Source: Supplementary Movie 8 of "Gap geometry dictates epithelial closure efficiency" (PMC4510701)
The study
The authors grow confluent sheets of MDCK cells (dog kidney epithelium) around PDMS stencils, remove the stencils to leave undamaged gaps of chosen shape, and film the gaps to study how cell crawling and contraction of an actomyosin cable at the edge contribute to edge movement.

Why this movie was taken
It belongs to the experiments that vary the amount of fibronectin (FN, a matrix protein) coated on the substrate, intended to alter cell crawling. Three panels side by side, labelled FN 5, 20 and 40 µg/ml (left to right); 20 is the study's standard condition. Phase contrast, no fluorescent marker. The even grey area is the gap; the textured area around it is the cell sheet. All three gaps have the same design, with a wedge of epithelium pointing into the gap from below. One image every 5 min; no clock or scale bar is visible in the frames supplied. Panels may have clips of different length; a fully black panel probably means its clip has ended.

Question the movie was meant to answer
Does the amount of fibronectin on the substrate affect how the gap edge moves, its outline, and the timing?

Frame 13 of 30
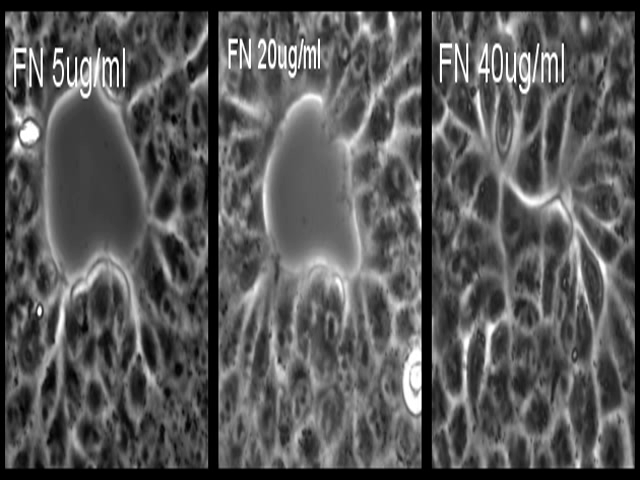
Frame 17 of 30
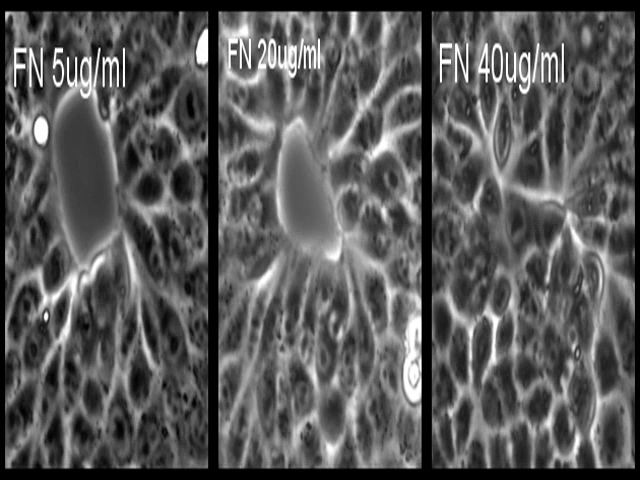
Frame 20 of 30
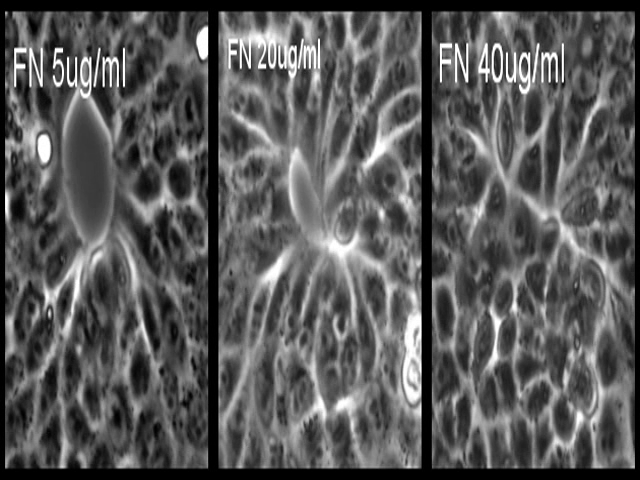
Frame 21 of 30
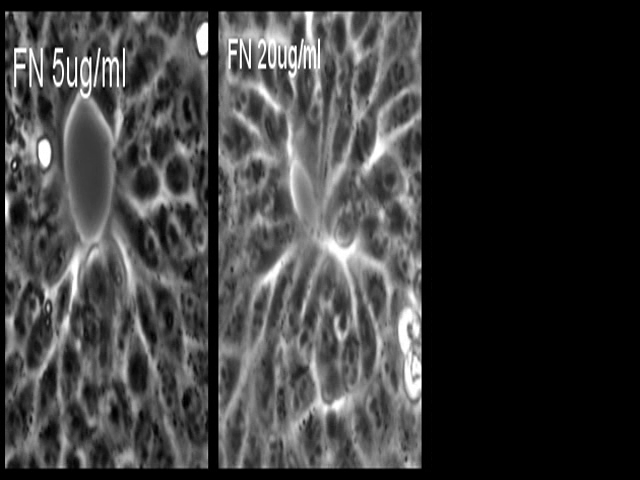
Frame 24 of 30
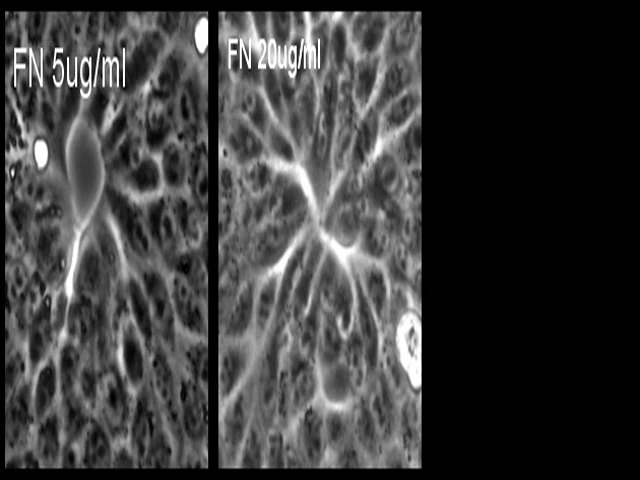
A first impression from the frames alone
Tissue marked by a bright body first moves toward the gap, then back away from it while the flank in front of it closes the last opening. Frames: a bright rounded body appears beside the gap around frame 13 and drifts toward the gap until about frames 20-22. It then moves steadily away through frame 30. Over the same late frames the flank between it and the opening covers most of the remaining width, and a bright straight border lengthens between body and vertex. The bright object at the opposite panel edge stays roughly in place, which argues against stage drift. Inference: if the body is attached to the sheet, the cells between it and the vertex roughly double their span, so the last step on this flank is local stretching or spreading against a rear that recedes. That differs from the whole flank being drawn in by a ring. The receding rear could be pulled by tissue farther out, could be relaxing elastically, or could be gripping the substrate and being pushed back by traction of spreading front cells. The notes describe the flank taking the lead but not the reversed motion behind it.

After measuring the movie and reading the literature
A round cell moves back, the sheet does not
A bright rounded cell beside the closing gap moves toward it and then back, but the sheet around it keeps moving toward the gap or stays put apart from a thin zone touching the cell, so this one cell is not a marker of backward tissue flow.

As an epithelial gap closes, cells on each flank move inward. The first reader saw a bright round body beside the 5 µg/ml gap move toward the opening and then away, and read it as the flank's rear receding while its front stretched.

The missing tests come first. This movie has no membrane label, depth, death or mitosis marker, or traction data, so the body's position in the sheet, its identity and the cause of its motion are untested. One result also went against a simple slip: with the body masked, 5 of 42 adjacent patches in frames 22-26 and 6 of 21 in frames 26-30 moved backward by 3 px or more. A thin zone touching the body is therefore affected, unless halo biases those patches.

What is seen is this. One cell retracts and rounds up at frames 10-13, moves 9 px toward the gap over frames 14-22, then 20 px away by frame 30. Drift is about 2 px; the reader's fixed object at the opposite edge is clipped and unusable. Beyond the body's surround the flank does not reverse: 0 of 57 body-free patches move back, median +8 px, though these overlap and only 12 lie at the body's height. Patches behind the body are nearly still in frames 22-26 (median +1, 2 of 30 backward); only 2 could be tracked there later. One granule behind it moves 5 px toward the gap, and the body closes on it from 34 to 9 px. The rear of the flank does not recede with the body, which largely meets the reader's refutation condition.

Two parts survive in weaker form. The body-side flank covers most of the last opening only in frames 26-29; the opposite flank moved more in frames 22-26. The flank elongates about 1.4-fold from the granule, far less than the body suggests.

The likely account is a rounded, perhaps extruding, cell moving relative to its sheet, possibly with its closest neighbours as its vacated footprint closes. Bright appearance with sharp shrinkage is a published sign of MDCK extrusion (PMC7810754). An attached mitotic cell is not excluded.

In Movie 1 all six tracks of four bodies followed nearby tissue within 4 px, a weak control since they are not beside the last opening; Movie 9 was not testable. The source paper's Figs 1, 5 and 6, Suppl. Fig. 2 and text searches show edge motion only. This is one cell used as a faulty marker, and I would not pursue it as tissue mechanics.

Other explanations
1. Whole flank rear recedes while the front stretches (first reader): about 0.04. For: the body, a 1.4x elongation, and a few backward patches at the body's edge. Against: body-free patches and the granule behind do not recede.
2. Local pull-back confined to the body and its closest neighbours, for example closing of the rounded cell's vacated footprint or retraction along its border: about 0.3, and compatible with the best explanation. For: 5 of 42 and 6 of 21 adjacent patches move back; the bright zone behind the body narrows and it ends near its original site. Against: halo around the body may bias those patches. Cause untested.
3. Stage drift or panel shift: about 0.02. Far-field -2 px against -20 px.
4. Attached mitotic cell: about 0.15. For: round, bright, at a cell border. Against: no division seen in about 85 min; no marker.

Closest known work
Nearest opened: PMC7810754 (opened in part). MDCK apoptotic extrusion; onset defined by a bright phase-contrast spot and sharp shrinkage, neighbours closing the site by lamellipodia and purse string. Same: cell line and appearance. Differs: confluent sheet, death marker, no nearby gap. Left as new: only that one rounded cell beside a closing gap moved outward relative to the sheet; I did not find this in the passages read, one event.
PMC4510701 (source, opened): edge motion only.
PMC4309897 (opened in part): HaCaT closure over non-adherent areas; force at the edge first points away from the gap centre. Force, not backward tissue motion.
PMC7349681 (abstract only): review of cell extrusion.

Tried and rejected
Coarse 29-px PIV gave negative motion near the body, but those windows contained it. Unmasked small windows left little coverage above the body, so a masked test was added; it found some backward patches at the body's edge and forced a narrower claim. A check's near-tissue medians in the main movie (+3, and 0 for frames 14-22 against +13) include patches on the static caption and are not relied on. Gap threshold fails after frame 26 and automatic edge peaks jump, so late edges were read from enlarged views. Opposite-edge body rejected as fiducial (clipped). No micrometre scale used; panels look anisotropically stretched.

